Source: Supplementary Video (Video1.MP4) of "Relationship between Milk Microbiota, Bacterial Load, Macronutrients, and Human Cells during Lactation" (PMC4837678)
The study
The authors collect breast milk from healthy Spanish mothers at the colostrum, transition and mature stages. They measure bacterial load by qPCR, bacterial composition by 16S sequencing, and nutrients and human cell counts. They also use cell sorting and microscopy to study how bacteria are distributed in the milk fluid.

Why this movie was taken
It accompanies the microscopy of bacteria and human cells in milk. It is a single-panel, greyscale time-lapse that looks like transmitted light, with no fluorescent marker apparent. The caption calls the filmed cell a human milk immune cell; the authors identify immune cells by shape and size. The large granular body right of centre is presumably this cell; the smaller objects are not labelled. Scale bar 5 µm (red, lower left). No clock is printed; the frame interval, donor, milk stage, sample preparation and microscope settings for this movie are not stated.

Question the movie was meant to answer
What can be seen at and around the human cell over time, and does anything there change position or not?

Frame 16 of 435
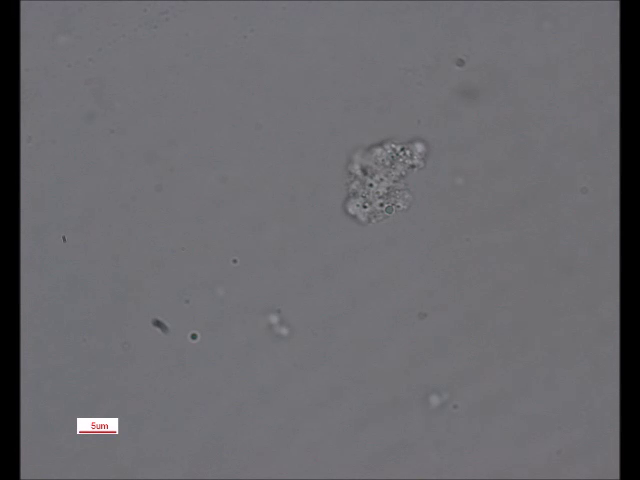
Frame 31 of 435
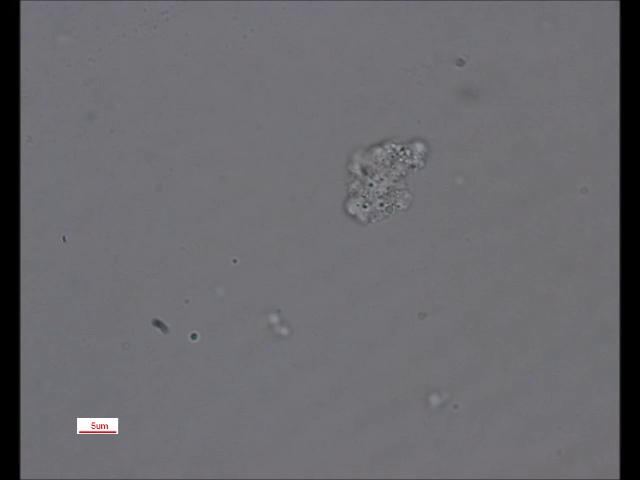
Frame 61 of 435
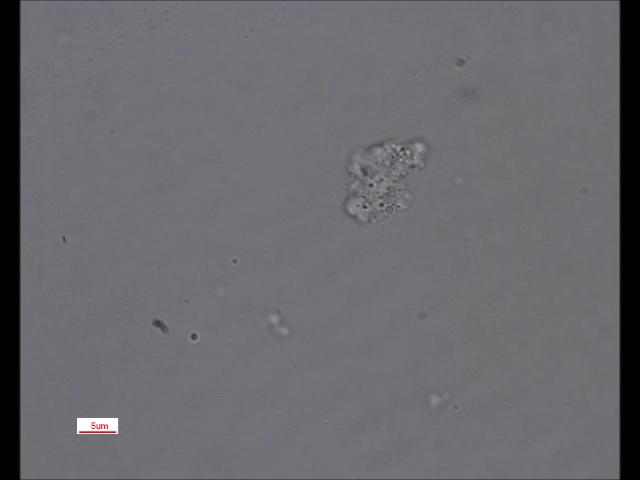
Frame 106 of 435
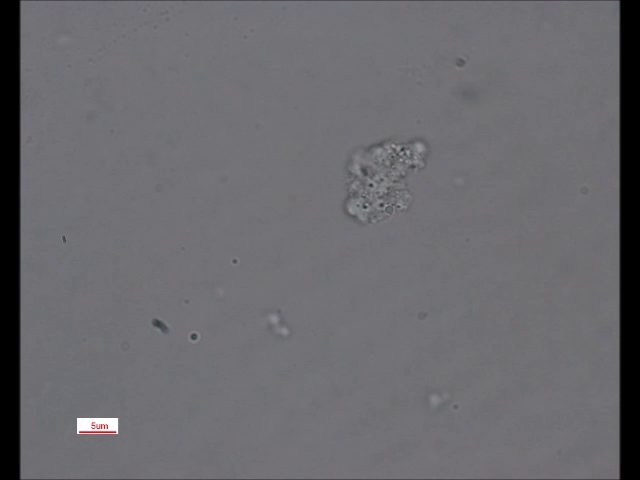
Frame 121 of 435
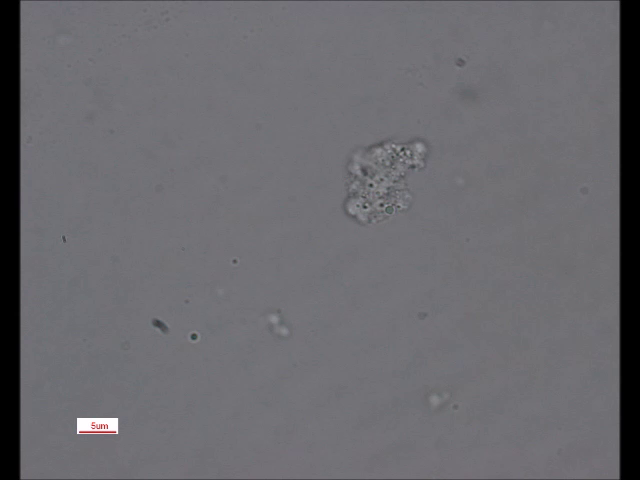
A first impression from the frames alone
One half-micrometre body jiggles in a confined range while the rest of the cell is still. My earlier measurements show a bright body with a dark edge stepping about 0.1-0.35 µm back and forth, staying within about 0.35 µm and making no net progress. The clearest swing is outward and back across frames 226-256. Granules about a micrometre away hold their places to a few hundredths of a micrometre. Established physics: a free body this size in watery fluid would escape within seconds, if the recording is near video rate (a guess). Inference: it is tethered or caged, for example a bacterium or fat globule bound by flexible links, a granule in a fluid-filled vacuole, or a trembling protrusion. It is the only body that could be a microbe or globule in contact with the cell, so it bears most directly on the movie's question.

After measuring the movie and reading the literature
One speck on a milk cell jiggles, confined
In the one available film of a cell from human milk, a single tiny speck at the cell's edge jitters within less than half a micrometre without going anywhere while the other measured granules stay almost still; the authors had already reported movement in this film and called it a live bacterium, but the film alone cannot tell a living microbe from a loosely held particle shaken by heat.

The tests that would name this body or the cause of its motion (stain, killed control, fast uncompressed recording) cannot be run here. What follows concerns one body on one cell in one movie.

A cell from human milk carries many granules and one small bright body in the notch of its right margin. The first reader said this body jiggles in place while the rest is still. That is confirmed, within limits.

The file has 435 frames, but the picture changes once every 15 and the body is frozen in between, leaving 28 independent pictures. The cell drifts slowly; I removed that. Three trackers then agree that the body wanders with an SD of 0.07-0.10 µm per axis and a widest excursion of 0.33-0.48 µm. The swing around frames 226-256 is real but is three pictures. Six of seven other places tracked in the cell hold to 0.003-0.018 µm; the seventh overlaps the body and partly follows it. In the picture-to-picture difference map the body scores 10.0 and the next place 3.7. Faint outside particles are too noisy to call still.

The body is confined. Its squared displacement is as large after one picture as after twenty, which free walks almost never do. This holds whatever the frame interval, so the guess of video rate is not needed. There is no trend or memory.

The cause is inferred. Thermal shaking on a soft hold would relax in 7-17 ms under plain assumptions and look like this. But centroid positions are not Gaussian on each axis, so a harmonic tether is not shown; a cage fits too, and weak active wriggling sampled slowly is not excluded.

Identity is untested. The image is 0.46 µm wide, near the optical limit. An attached bacterium, granule, bleb or fat globule all fit. 'The only body that could be a microbe in contact' is too strong: attached microbes could be still.

The paper already cites this movie for live bacteria moving in the matrix of immune cells, and its caption describes a live bacterium embedded in the surface; this is very probably the same body. Figure 7 shows bacteria on milk cells but no movement, and Supplementary Figure 1 and Figure 4 are unrelated. Confined vibration of attached bacteria is established on glass (PMC5491521).

What is left as new is a measurement: the movement is confined and random, so by itself it shows loose attachment, not life. Interest is low.

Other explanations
1. Active movement of a pinned live bacterium (the authors call it live and moving): about 20% as cause of the motion. For: bacteria on milk cells by SEM and DAPI. Against: no directed run, trend or memory. Untested: viability, DNA.
2. Granule in a fluid vacuole, or a trembling bleb: not excluded. For: dark edge moves less than bright part, flat-topped centroid distribution, and the overlapping (400,168) patch follows the body. Against tremble of the whole edge: (413,166) and (395,182) have SD at or below 0.013 µm.
3. Compression artefact: under 2%. The same codec leaves six control places at SD 0.018 µm or less. The uncompressed recording is not available.
4. Drift or focus: under 2% as the cause. Drift is slow and common to the cell, and was removed. Residual slow change remains in some controls, whose MSD grows with lag while the body's does not.
5. Tracking jumps between two spots: occurred in 7 of 28 unconstrained fits, discarded. Centroid, template and first pixel component (45% of variance, r = 0.96) agree.
6. Two-state hopping: one component preferred by BIC in both trackers (-36.2 vs -32.6; -33.7 vs -25.9); with 28 pictures this is weak evidence.

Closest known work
PMC4837678 (source; opened): same movie and movement, called a live bacterium. Left as new: only the measurement that it is confined, and the comparison with still granules.
PMC5491521 (opened in passages), nearest for the physics: cocci attached to glass vibrate in place by confined Brownian motion through reversible tethers. Same: confined jiggle. Different: known bacteria, glass, fast imaging, amplitudes 6-78 nm in the table rows seen (250-300 nm rare and linked to wandering), position memory up to several seconds; here excursions look larger (amplitude definitions not matched) and no memory is seen at an unknown interval.
PMC9813155 (not opened): trapped particle fluctuating against vesicle membranes. PMC7568703 (not opened): live neutrophils with bacterial aggregates.
Milk-cell searches gave only the source as a direct match.

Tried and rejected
Treating 435 frames as independent: rejected, 28 pictures after the start.
Raw variance map: many granules light up through drift; after registration one body stands out.
Unconstrained Gaussian fit: jumped to a neighbouring bright spot in 7 of 28, false two-position pattern.
Constrained Gaussian fit: 9 of 28 at a limit; clean subset gives smaller excursions.
Harmonic trap as proved: rejected, centroid distribution not Gaussian per axis.
Position-linked brightness: r = -0.30, p = 0.12.
Disc at (390,210): centroid gave SD 0.05 and step 0.053 µm, but template tracking gives SD 0.003-0.005; the earlier value reflects its fading contrast.
(418,147): centroid gave SD up to 0.12 µm in a check and 0.014; the first was peak switching.
(378,193): 0.02-0.03 µm by centroid; by template a slow drift, MSD growing with lag.
First field-particle table: inflated by peak switching, replaced in a check.

